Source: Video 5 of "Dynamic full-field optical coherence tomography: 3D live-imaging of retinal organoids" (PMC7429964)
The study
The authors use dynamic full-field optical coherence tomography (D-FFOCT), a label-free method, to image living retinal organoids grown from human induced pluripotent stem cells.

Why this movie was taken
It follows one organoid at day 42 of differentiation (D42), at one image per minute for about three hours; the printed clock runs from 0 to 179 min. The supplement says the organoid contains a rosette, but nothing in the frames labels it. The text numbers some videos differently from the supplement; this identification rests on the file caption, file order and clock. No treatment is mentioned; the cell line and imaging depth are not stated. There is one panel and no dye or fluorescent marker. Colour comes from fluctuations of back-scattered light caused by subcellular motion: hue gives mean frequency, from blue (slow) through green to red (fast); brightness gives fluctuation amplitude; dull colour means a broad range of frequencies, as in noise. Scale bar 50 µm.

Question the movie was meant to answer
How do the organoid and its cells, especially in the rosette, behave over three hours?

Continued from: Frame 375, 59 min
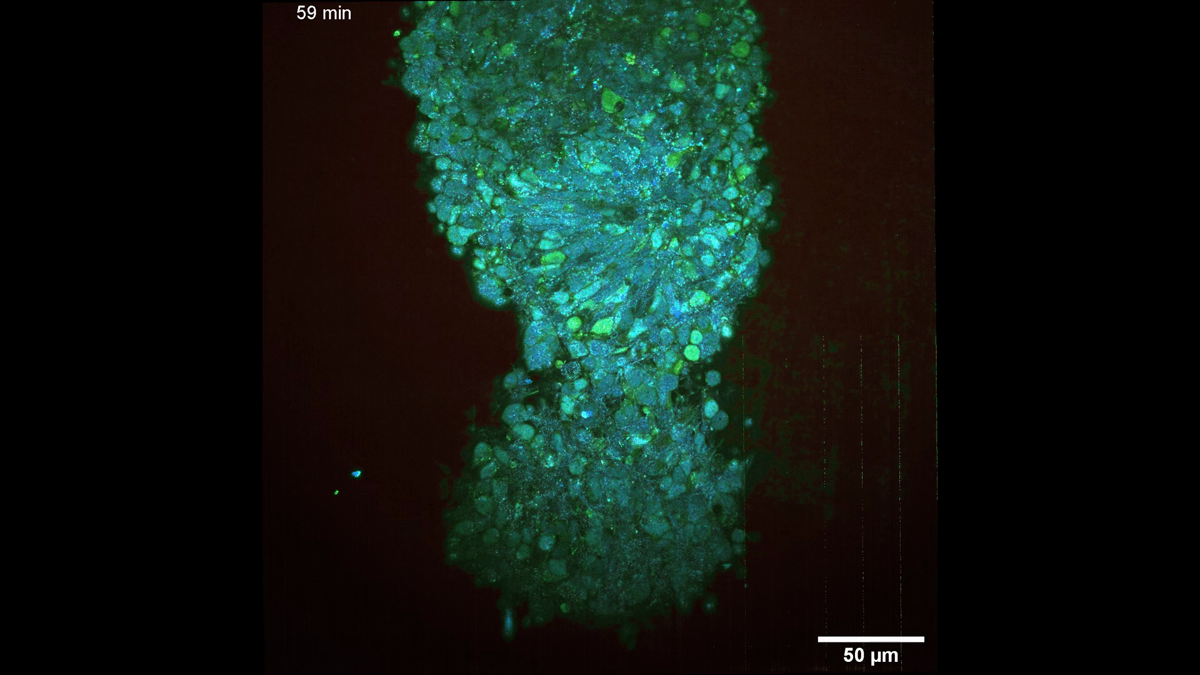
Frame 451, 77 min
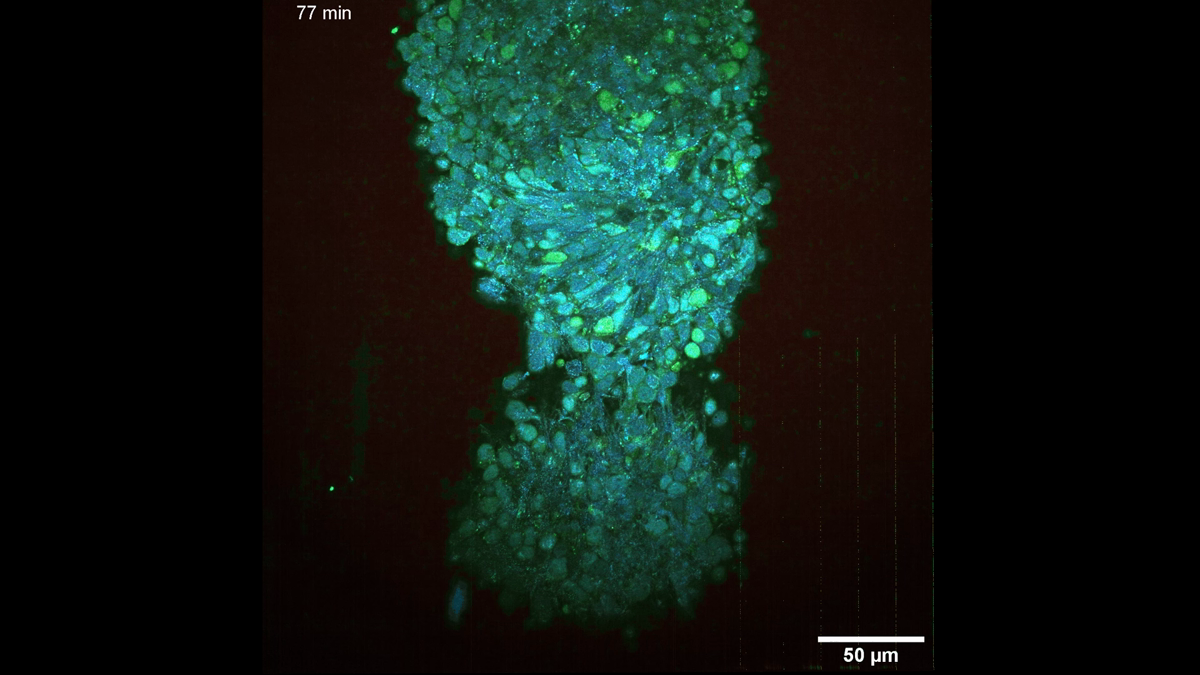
The organoid's neck keeps coming apart while the rosette stays intact. From about 68 min the gaps deepen and the cells bridging the neck give way to thin strands running along its axis between the rosette side and the far lobe. These could be neurites or retraction fibres stretched as cells lose contact and pull back. Cells leaving the optical section could also expose them, but the rosette's steady convergence argues against a large sideways shift of the tissue. The rosette's centre darkens gradually over these minutes, so a small lumen may be opening or entering the section.

Several cells change individually, which focus explains less easily. A rounded cell standing free in one gap shrinks around an intense core, mostly between 68 and 74 min, its strongly fluctuating area falling by about half; this suggests condensation and early death. Of the two fast-fluctuating cells, the first looks smaller and dimmer and the second persists; neither has divided, so ordinary mitosis is now unlikely. The edge cell that began brightening near 53 min rounds up and reaches full strength by about 70 min. Many other cells around the rosette now fluctuate strongly too. The coarse-granuled body persists, so it was not flicker, whereas the void beyond the rosette is no longer clear.

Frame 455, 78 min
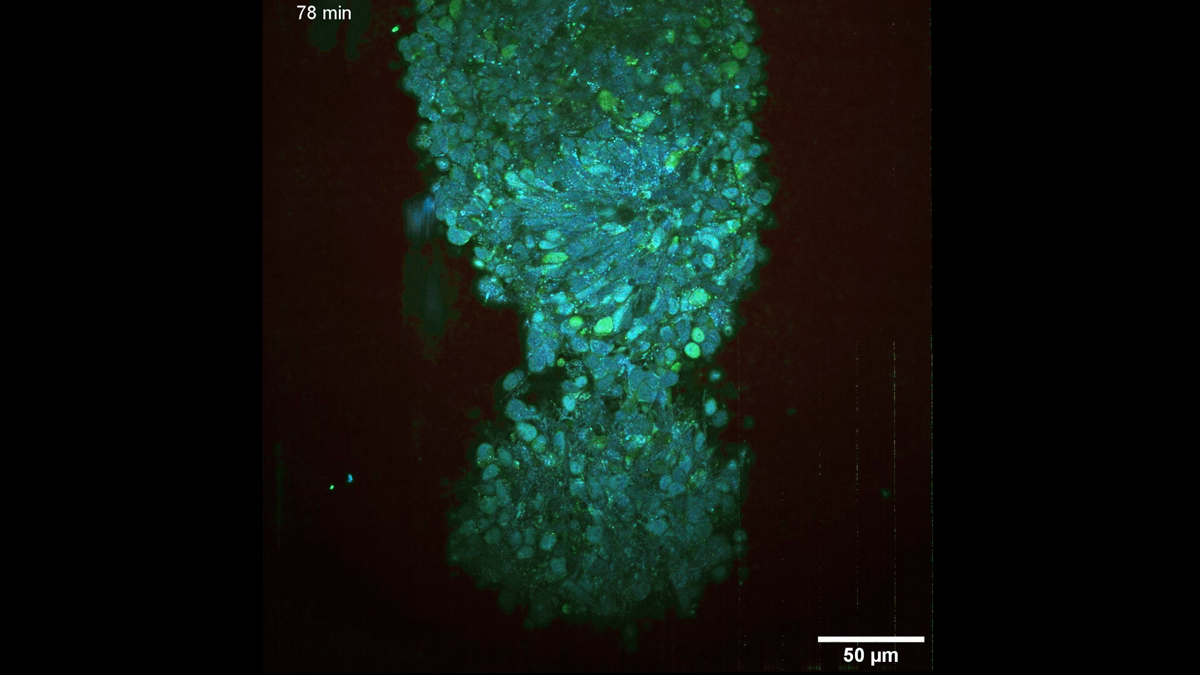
The organoid does not visibly rearrange in this minute. The rosette's slender cells keep converging on the same dark centre, the gaps beside the neck stay open, and the fast-fluctuating cells near the neck and along the rosette's outer edge keep their positions and shapes, none splitting or fragmenting.

The rosette as a whole nevertheless drops by about a tenth in fluctuation strength, and most of its strongest cells dim together, while the far lobe does not. Many cells would hardly quieten at once within a minute, so the optical section has probably shifted slightly. Part of the high activity seen around the rosette at 77 min therefore depends on focus.

The thin strands along the neck become fainter while the cell bodies around them stay put. Stretched fibres would hardly be lost together so quickly, so part of their prominence at 77 min probably came from the same shift. That makes them weaker evidence for cells pulling apart, although the gaps themselves persist. The coarse-granuled body at the neck gap persists without a smooth outline, still compatible with degeneration or vesicle loading.

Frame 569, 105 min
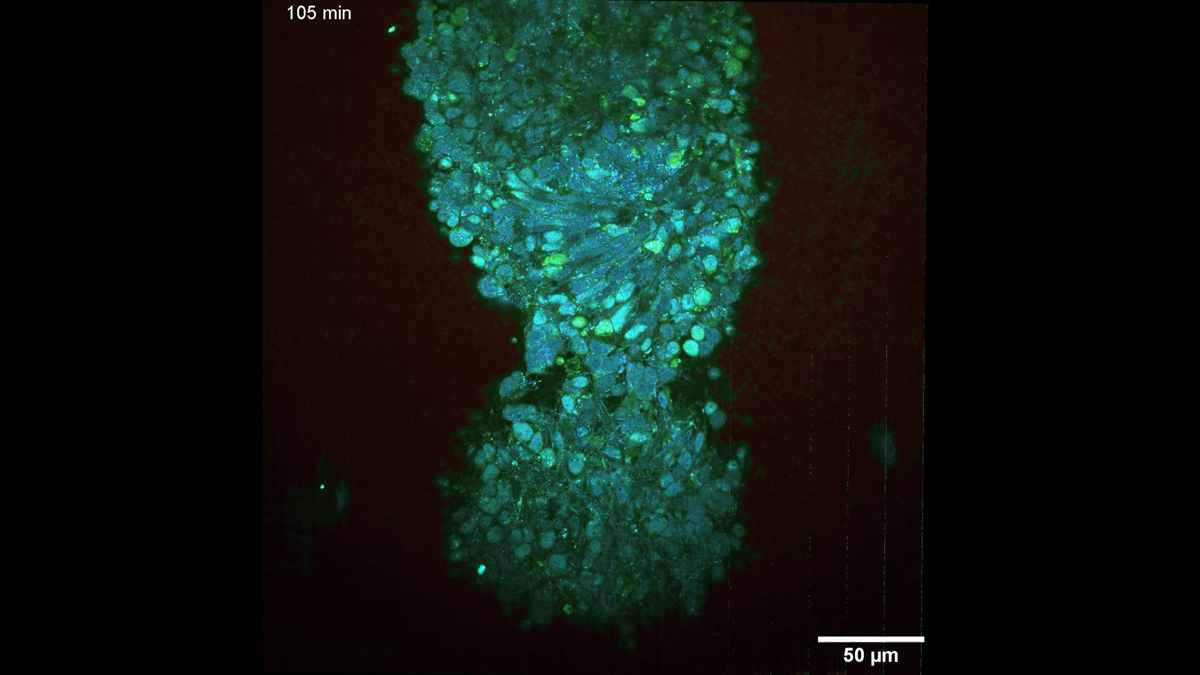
The rosette remains stable while a few individual cells change, and the neck loosens no further. Slender cells still converge on the same dark centre. One neck gap narrows by about a third while the other stays open, and strands still bridge them. The free margin on the rosette's nearer side recedes by about 4 µm as single marginal cells fade from view; they may be rounding up, leaving the section or detaching.

Inside the rosette, a cell about 20 µm from the centre, toward the neck, becomes compact and angular, with stronger, faster fluctuation from about 91 min. It could be rounding up for division near the apical side, but no split is visible, and stress is equally possible.

On the rosette's opposite side, the large fast-fluctuating cell that had held the void fades between about 84 and 110 min. It may be losing organelle motion or leaving the section. Its neighbour stays in place, but small, fast-fluctuating bodies appear beside it from about 87 min, possibly fragments of a dying cell.

The first long-lived bright cell near the neck dims further and the second becomes more irregular, whereas the third persists with its neighbour. The coarse-granuled body becomes a loose cluster of faster granules, favouring degeneration over simple vesicle loading.

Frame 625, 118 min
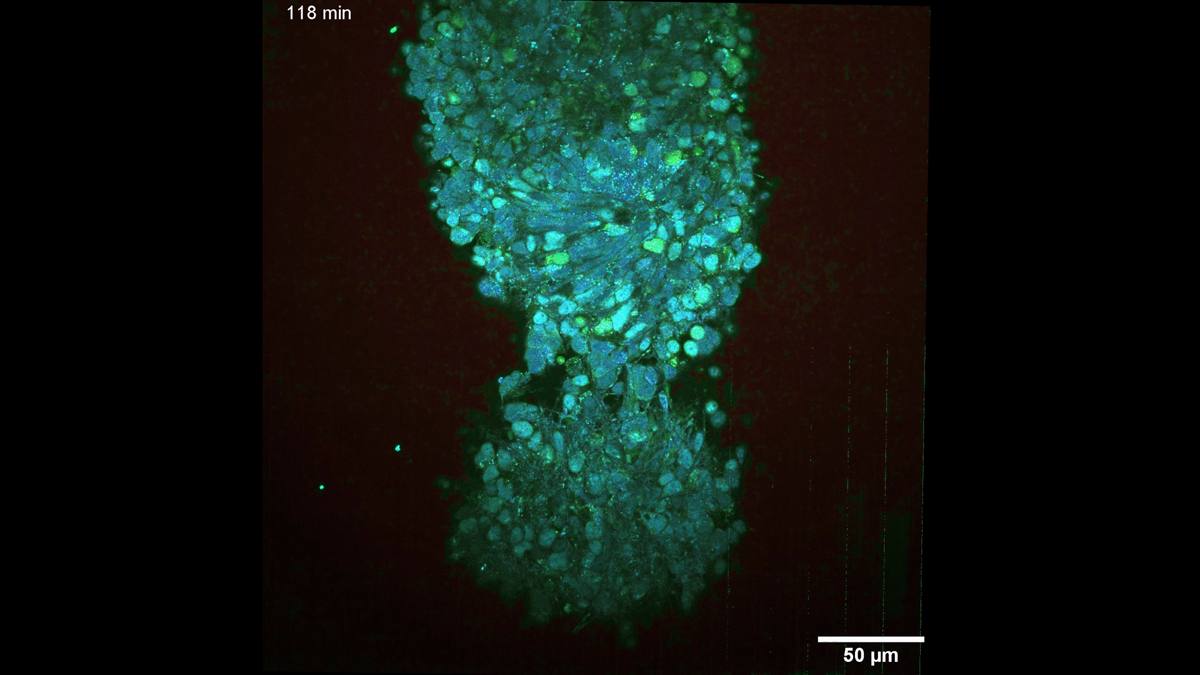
The rosette keeps its anchored core while the cells of the neck lose contact again. The slender cells still converge on the same dark centre. In the neck, the gaps darken and widen modestly, and a cell beside one gap turns from a rounded body into a smaller, ragged one. Its neighbours stand apart with thin strands between them. Weakening adhesion and cell retraction are possible, though the far lobe's concurrent dimming suggests that focus also contributes.

The cell near the rosette's centre, toward the neck, grows more compact and fluctuates faster still, but after about 27 min it has not split. A delayed mitosis or stress both remain possible. Right beside the centre another small cell brightens by 118 min, too late to interpret.

The coarse-granuled body has faded, with fewer granules, again fitting degeneration. The third fast-fluctuating cell and its neighbour persist whole as a pair, so high activity alone need not mean imminent death.

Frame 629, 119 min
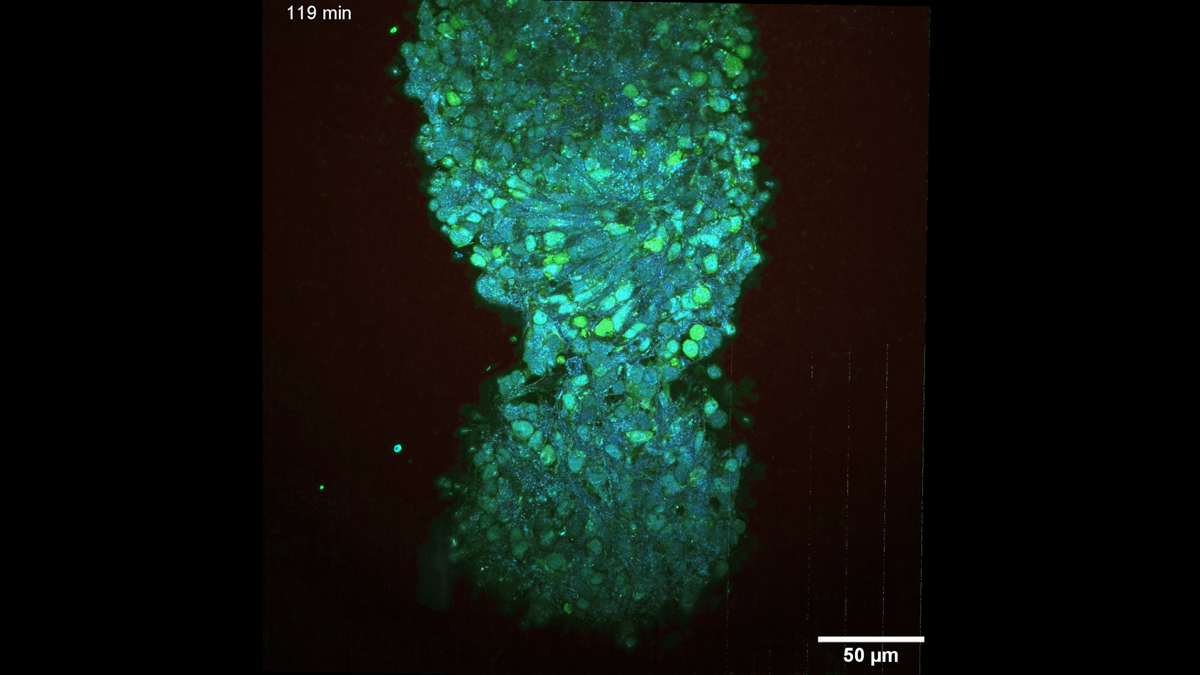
The organoid probably did not rearrange in this minute, although its neck looks fuller. Fine strands and granules now cross gaps that were dark at 118 min, whose dark area falls by nearly half at once, and the far lobe regains granules throughout. Cells could hardly extend so many processes in a minute, so the optical section has probably shifted slightly or the sample moved. The gaps' depth at 118 min was therefore partly optical.

The rosette's slender cells still converge, although their dark centre is less distinct. The compact cell near that centre remains undivided and looks more irregular. The third fast-fluctuating cell and its neighbour stay whole and round while their fluctuations shift faster, but many cells across the tissue do the same, so this is not evidence of a change in their own state.

The coarse-granuled body shows many slow granules again, so its fading at 118 min was not lasting degeneration.

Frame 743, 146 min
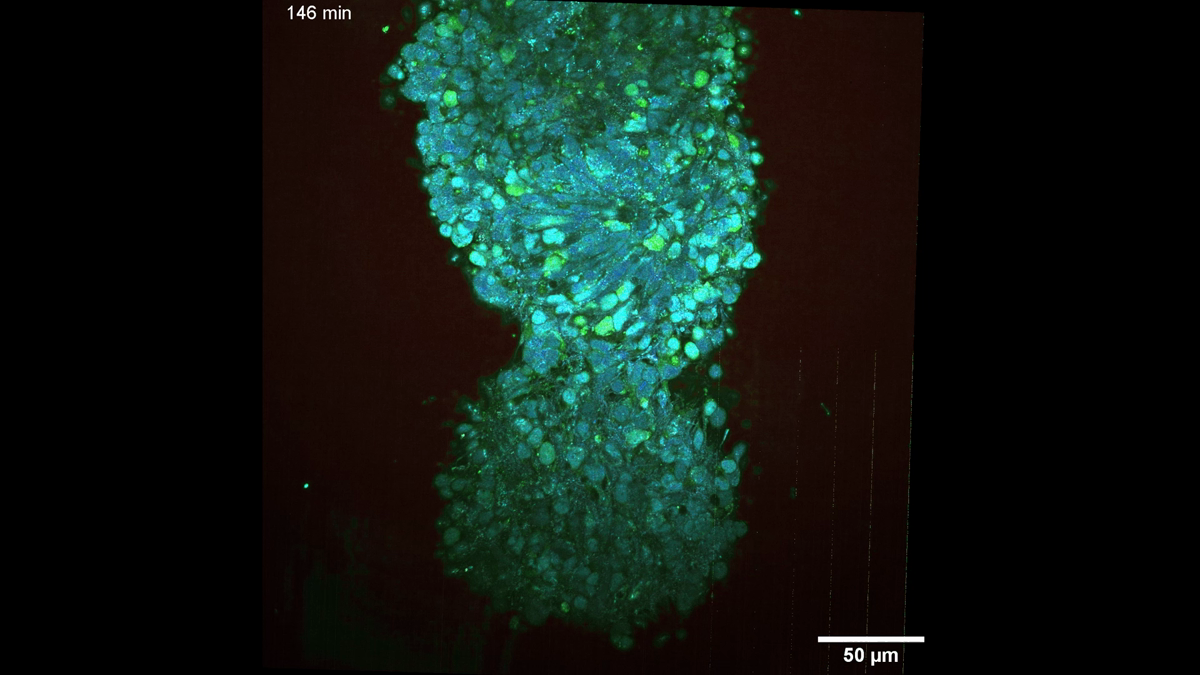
The rosette's core stays anchored while individual cells around it change shape. Among its slender cells, about 33 µm from the centre, a fast-fluctuating spindle becomes lobed around 119 min and by 140 to 146 min forms a crescent against a rounded neighbour, which begins to fluctuate faster itself. One cell may be engulfing or collapsing over the other, although two overlapping cells in one section could look alike.

At the outer edge, the cell that had rounded up near 70 min is still present at 146 min but becomes smaller and elongated from about 129 min, among a growing crowd of granules. The dim, rounded cell touching the fast-fluctuating pair also stays visible, so no edge cell is clearly lost. The pair remains unsplit; by 146 min one member looks smaller and both fluctuate more slowly. The compact cell near the centre is undivided after almost an hour, making ordinary mitosis less likely.

More cells around the rosette fluctuate strongly than at any earlier time. One neck gap is filled by fine strands between 137 and 139 min while the other stays open. So sudden a change again suggests that gap depth depends partly on focus.

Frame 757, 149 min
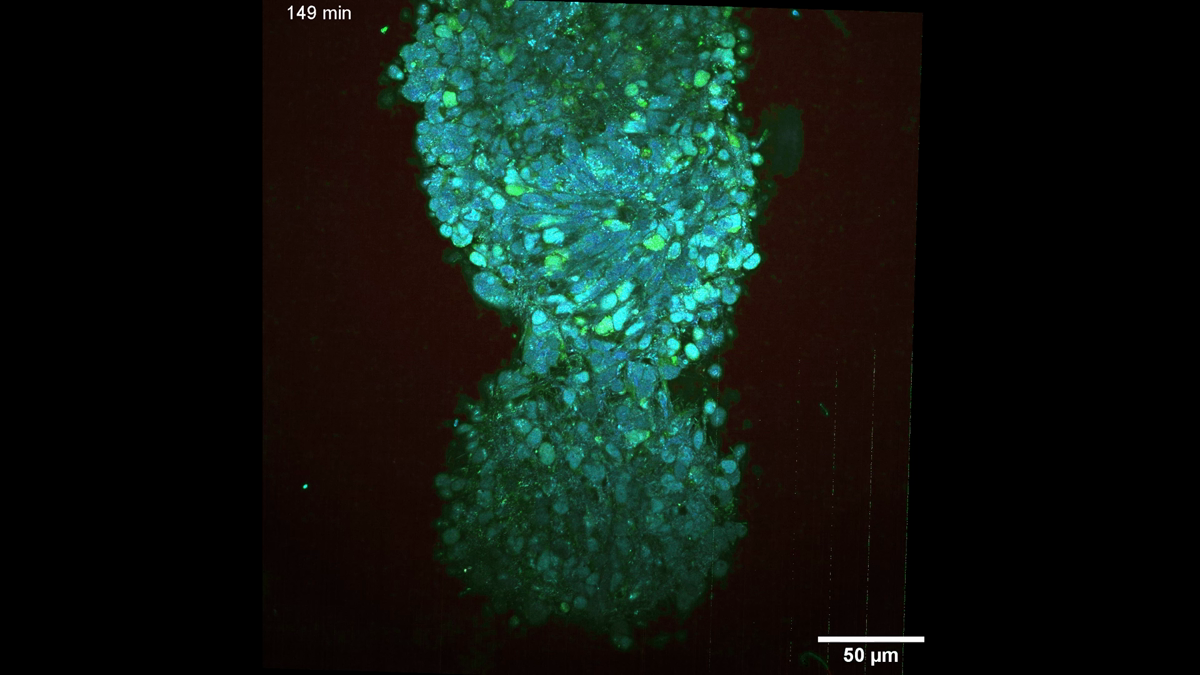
One of the two older bright cells by the neck shrinks over these three minutes: the first, already small, loses about a third of its strongly fluctuating area and flattens, while a dark space opens against one side. This fits a dying cell collapsing or being squeezed, though it could also be slipping out of the section. Its partner and the bright cells at the rosette's edge stay whole, and the smaller member of the pair there dims further.

The rosette stays anchored, with slender cells converging on the dark centre and the compact, fast-fluctuating cell beside it keeping its angular outline. No cell visibly divides.

In the neck, fine strands fade and a dark space opens around the coarse-granuled body by 147 to 148 min. The cells on either side barely move while the far lobe dims, so a slight focus shift explains this better than sudden retraction. A slow-fluctuating rod, about 5 µm long, changes position within the outline of a neck cell each minute; another slow body at the far lobe's margin stands out only at 148 min. Both are probably mobile particles rather than cells changing state.

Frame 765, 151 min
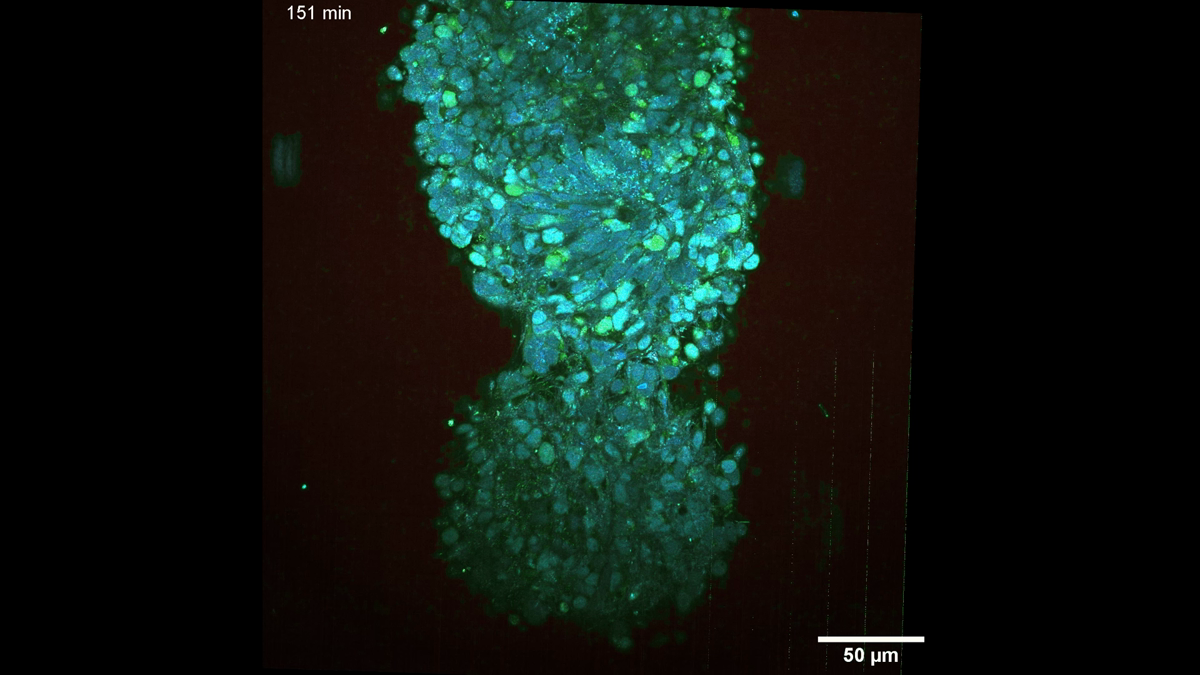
The first of the two older bright cells by the neck goes on collapsing: by 151 min only a narrow, slanted remnant borders a dark space where the rounded cell had been. Progressive flattening of one cell while its neighbours keep their shapes favours death or compression, although movement out of the section is possible. The rosette itself does not rearrange, its slender cells still converge on the dark centre, and the compact cell beside that centre remains undivided an hour after its activity rose.

Fast-fluctuating granules flare through part of the far lobe, the neck and some margins at 150 min, then largely vanish by 151 min while the cell bodies stay put. Slight sample motion during one measurement explains this better than a burst of organelle transport. It also strengthens the suspicion that the fast spots lost soon after 0 min were partly motion.

The intense, slow-fluctuating rod in one neck cell is still within the cell's outline but has turned and shifted again. Its continual displacement argues against condensing nuclear material; a mobile particle in or over the cell is more likely.

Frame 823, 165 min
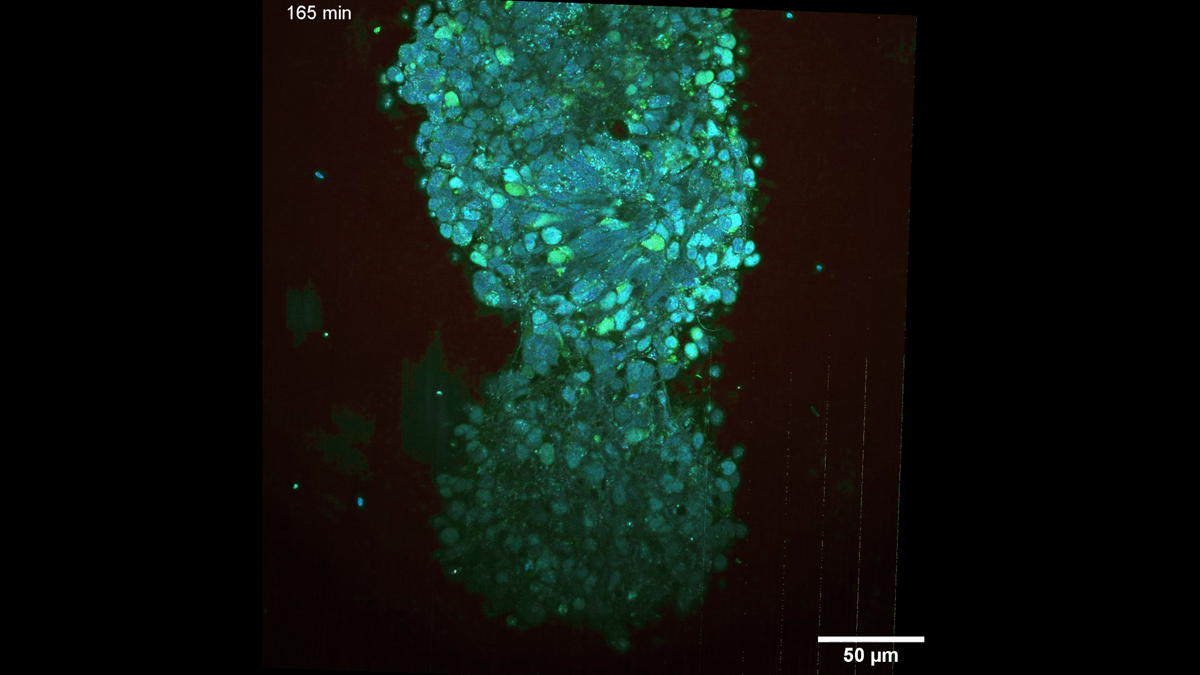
A void opens abruptly in the broader part of the organoid, about 40 µm from the rosette's centre on the side away from the neck. It is absent at 158 min, distinct one minute later and persists to 165 min, roughly the width of one cell. Its surrounding cells hardly move, so a cell there may have lysed or dropped out of the section; a fluid-filled vacuole or gap reaching the section would look the same, and no fragments show which.

Near the neck, the remnant of the first older bright cell thins to a sliver and is almost gone by 165 min, leaving a dark space. Beside one neck gap, a rounded free-standing cell shrinks to a small intense core between about 149 and 160 min, resembling the condensation of another gap cell near 70 min. Both fit cell death, but tissue-wide dimming over these minutes means that focus may contribute.

The rosette core stays anchored. The compact cell near the centre is still undivided after about 75 min of heightened activity. The slow-fluctuating rod leaves the neck cell at about 153 min and wanders beside it, confirming that it was a mobile particle and not part of that cell.

